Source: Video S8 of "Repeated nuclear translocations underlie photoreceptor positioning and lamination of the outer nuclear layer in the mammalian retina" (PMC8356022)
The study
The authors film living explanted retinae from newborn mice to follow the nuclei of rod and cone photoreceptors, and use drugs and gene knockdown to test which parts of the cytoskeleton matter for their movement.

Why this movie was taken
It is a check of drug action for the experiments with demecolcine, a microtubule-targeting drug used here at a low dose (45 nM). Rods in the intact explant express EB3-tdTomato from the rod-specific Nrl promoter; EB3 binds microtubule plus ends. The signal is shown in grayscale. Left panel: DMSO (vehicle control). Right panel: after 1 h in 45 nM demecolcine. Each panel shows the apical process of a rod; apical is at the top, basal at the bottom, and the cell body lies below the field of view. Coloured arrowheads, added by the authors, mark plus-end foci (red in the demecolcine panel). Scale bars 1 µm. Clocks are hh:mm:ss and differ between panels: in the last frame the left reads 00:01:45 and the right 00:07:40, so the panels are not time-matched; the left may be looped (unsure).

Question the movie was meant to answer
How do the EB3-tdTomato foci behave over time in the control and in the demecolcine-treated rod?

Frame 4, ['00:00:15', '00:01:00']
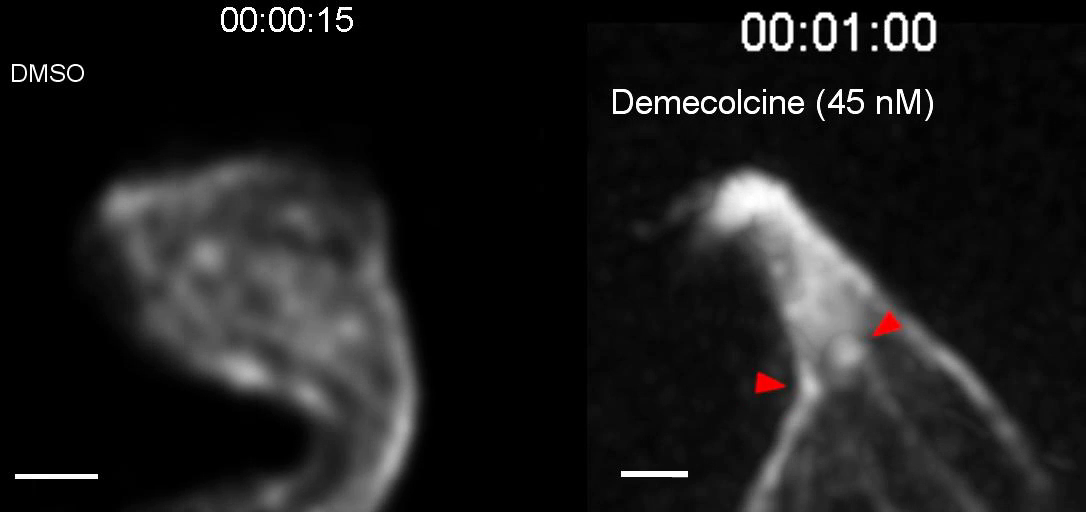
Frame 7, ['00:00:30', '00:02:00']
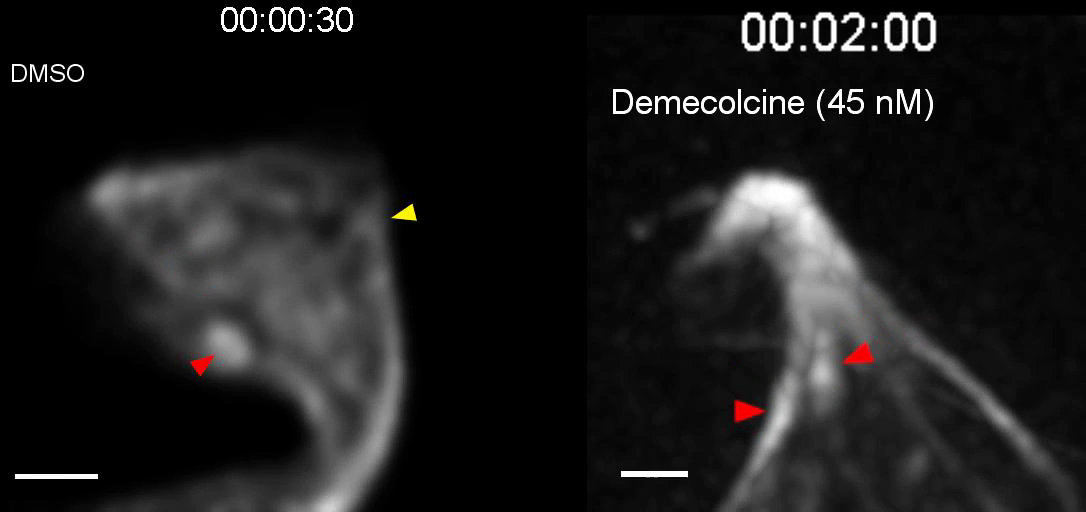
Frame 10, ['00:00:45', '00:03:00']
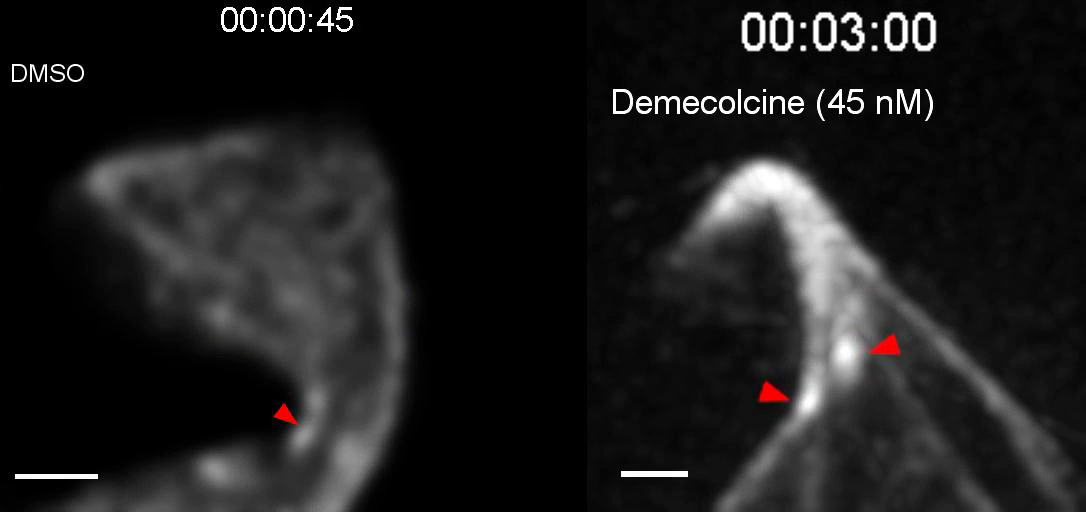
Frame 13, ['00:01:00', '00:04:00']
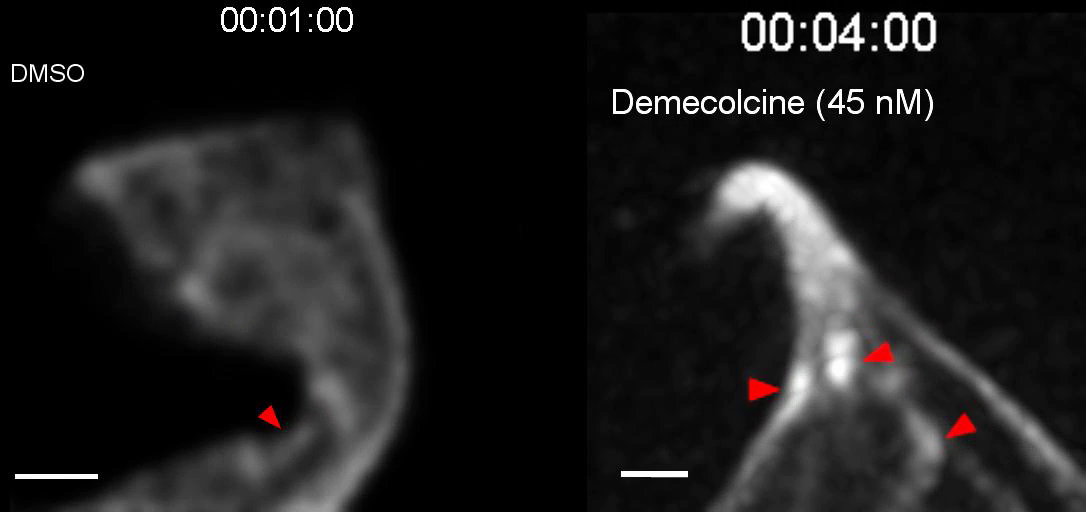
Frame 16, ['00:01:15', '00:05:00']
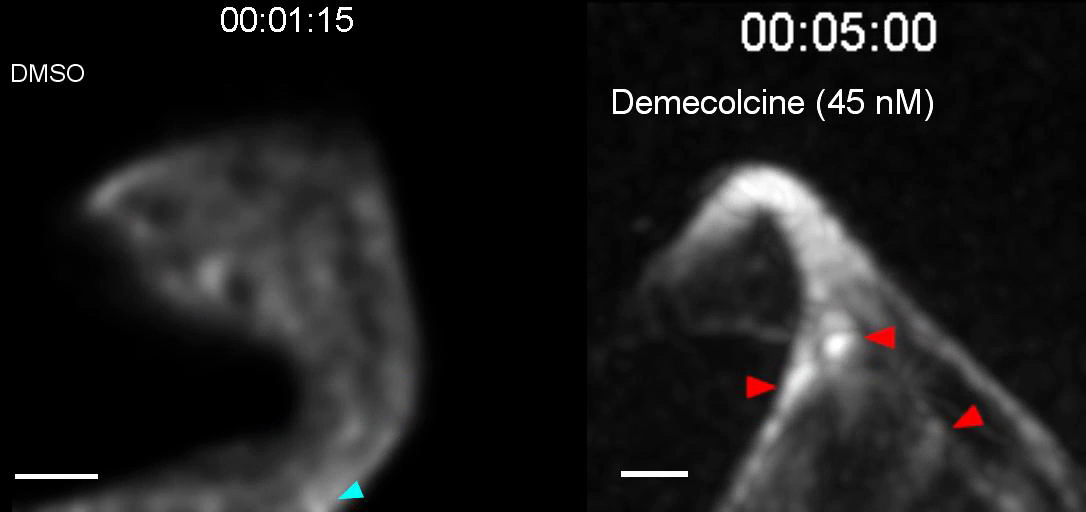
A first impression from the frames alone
EB3 persists for about 7 minutes at one level of the array despite suppressed growth. Seen: two foci marked from 0:40 stay close to the same strand junction to 7:40. They deform, split and partly fade without sustained elongation. Established: EB proteins exchange rapidly and favour growing caps, so a stalled end should normally lose its comet, and low doses of tubulin-binding drugs usually shorten or remove comets. A focus lasting minutes is therefore not an ordinary EB comet. Inference: possibilities are overlap or crosslinking of EB3-coated lattices, repeated regrowth at a barrier or capture site, or drug-bound ends kept in a cap-like state. The authors' marking as plus-end foci does not distinguish these. If this is lattice overlap, using these foci as the readout of plus-end speed could mislead.

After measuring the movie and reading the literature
Lasting EB3 spot at a fork, cause unresolved
In the one drug-treated rod filmed, a bright patch of a microtubule-tip marker stays at the same fork for seven minutes; the movie cannot tell whether this is labelled filaments crossing, several tips gathered there, or a frozen tip, and a check for crossing alone came out against it.

EB3 normally rides a growing microtubule tip and leaves soon after growth stops (established knowledge). The first reader asked whether spots that sit for seven minutes in a demecolcine-treated rod can be ordinary tips.

What could not be tested comes first. There is one treated rod, no tubulin label, one frame per 20 s, a clipped display, and no second demecolcine EB3 movie. Neither the cause of the spot nor the drug's role in it can be established.

What is seen: a bright patch lies at the fork in 22 of 22 frames, with net drift about 0.03 µm/min and an excursion of about 1 µm or less. It is the strongest peak of the lower field in 20 of 24 frames. The second, inner focus is separable in only 16 of 22. At a tighter 0.3 µm, the best fixed position is filled in 15 of 24 frames, and brightness jumps and splitting mean that one continuous object is not shown. All four marked DMSO spots travel, at about 5-10 µm/min, although one rests for 15 s and unmarked DMSO peaks stay for 40-60 s, some at the cell edge.

I first thought this was mainly crossing of EB3-coated strands, because whole bundles are labelled. The necessary test is whether signal summed across the process is raised at the focus. It is, modestly: 1.066 against 0.995 in other rows, higher in 15 of 21 frames, p=0.03 though frames are not independent. A synthetic extra spot of the same contrast would add 0.13. So crossing alone is disfavoured, and a wholly separate spot also overpredicts. Only frames 13, 14 and 16-19 have a clear excess. Focus position did not follow the process outline.

I therefore favour a mixture of converging labelled strands and intermittent added EB3 (about 45%), with clustered or repeatedly growing ends next (about 30%). Arrested ends that keep EB3 are less likely (about 12%), since EB3 falls at perturbed ends in vitro (PMC9948759) and low-dose vinblastine reduces EB1 targeting (PMC6742484). Damaged lattice (about 8%) has literature precedent but no evidence here.

The paper reports the stationarity as its result, 'cessation of movement of EB3-tdTomato foci'. Figure 2 and Fig. S3 plot no EB3 data in drug, and I found no discussion of why EB3 remains. Drug action is also supported by mitotic accumulation in Figure 2C, so the paper's main conclusion does not hang on this. What is left is a caution for reading Video S8: the marked foci in this one rod are not proven to be individual arrested plus ends.

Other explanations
(a) Several ends clustered at, or repeatedly growing into, the site without overlap mattering: about 30%, raised after a check. For: the summed-signal excess, brightness jumps, splitting. Against: 20 s sampling cannot show renewal, and the excess is clear in only 6/21 frames. (b) Truly arrested ends keeping EB3, the authors' implied reading: about 12%. For: no net travel for 7 min in this rod, versus 4/4 moving DMSO arrows. Against: EB3 falls as ends enter perturbed growth in vitro (PMC9948759); low-dose vinblastine reduces EB1 targeting (PMC6742484); spots split and merge. (c) EB3 on damaged or open lattice: about 8%. For: EB1 prefers disrupted lattice. Against: no direct evidence here. (d) Aggregate, vesicle or condensate: about 5%; the spots elongate along strands, which argues against. Whole-cell drift does not account for the persistence; panel mean stays 33.6-41.3, so no gross bleaching or loss of focus.

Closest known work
Nearest: PMC6742484 (opened, passages): low-dose vinblastine blunts ends and reduces EB1 targeting; EB1 favours disrupted lattice and can persist at a GMPCPP/GDP transition through growth and shortening. Same question of what EB marks when growth is suppressed; differs in drug, EB1, in vitro/LLC-PK1. PMC9948759 (opened, passages): EB3 falls as ends enter perturbed growth; vinblastine creates lattice defects; in vitro. PMC6035287 (opened, passages): colchicine with EB3 provokes catastrophes; ends stall at barriers until catastrophe; no minutes-long EB3 foci described in what I read. PMC2761489 (opened, passages): EB1 prefers GMPCPP lattice. PMC8284659 (abstract only): tip versus lattice Eb1 in axons. PMC8356022 (opened): source. Left as new: only the unexplained retention of EB3 signal at one fork in one demecolcine-treated rod; 10 searches found no report of that, which is weak evidence of absence.

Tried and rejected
My first reading, mostly crossing, rested on a row-sum ratio near 1. Adding a null and a synthetic-spot sensitivity check showed the test lies halfway between crossing only and extra spot only, so I narrowed the claim. Image autocorrelation: DMSO falls to about 0.27 by 50-60 s, drug stays 0.51-0.64 from 40 to 240 s; this favours a stiller drug array but is dominated by gross strand shape. Waist/kink pinning: no significant correlation, unreliable trace. Fixed-grid occupancy: site is top in drug (15/24, median 4), but DMSO ridges reach 16/22 within 105 s, so not drug-specific. DMSO linking allowed 0.3 µm per 5 s and includes ridge and edge peaks.

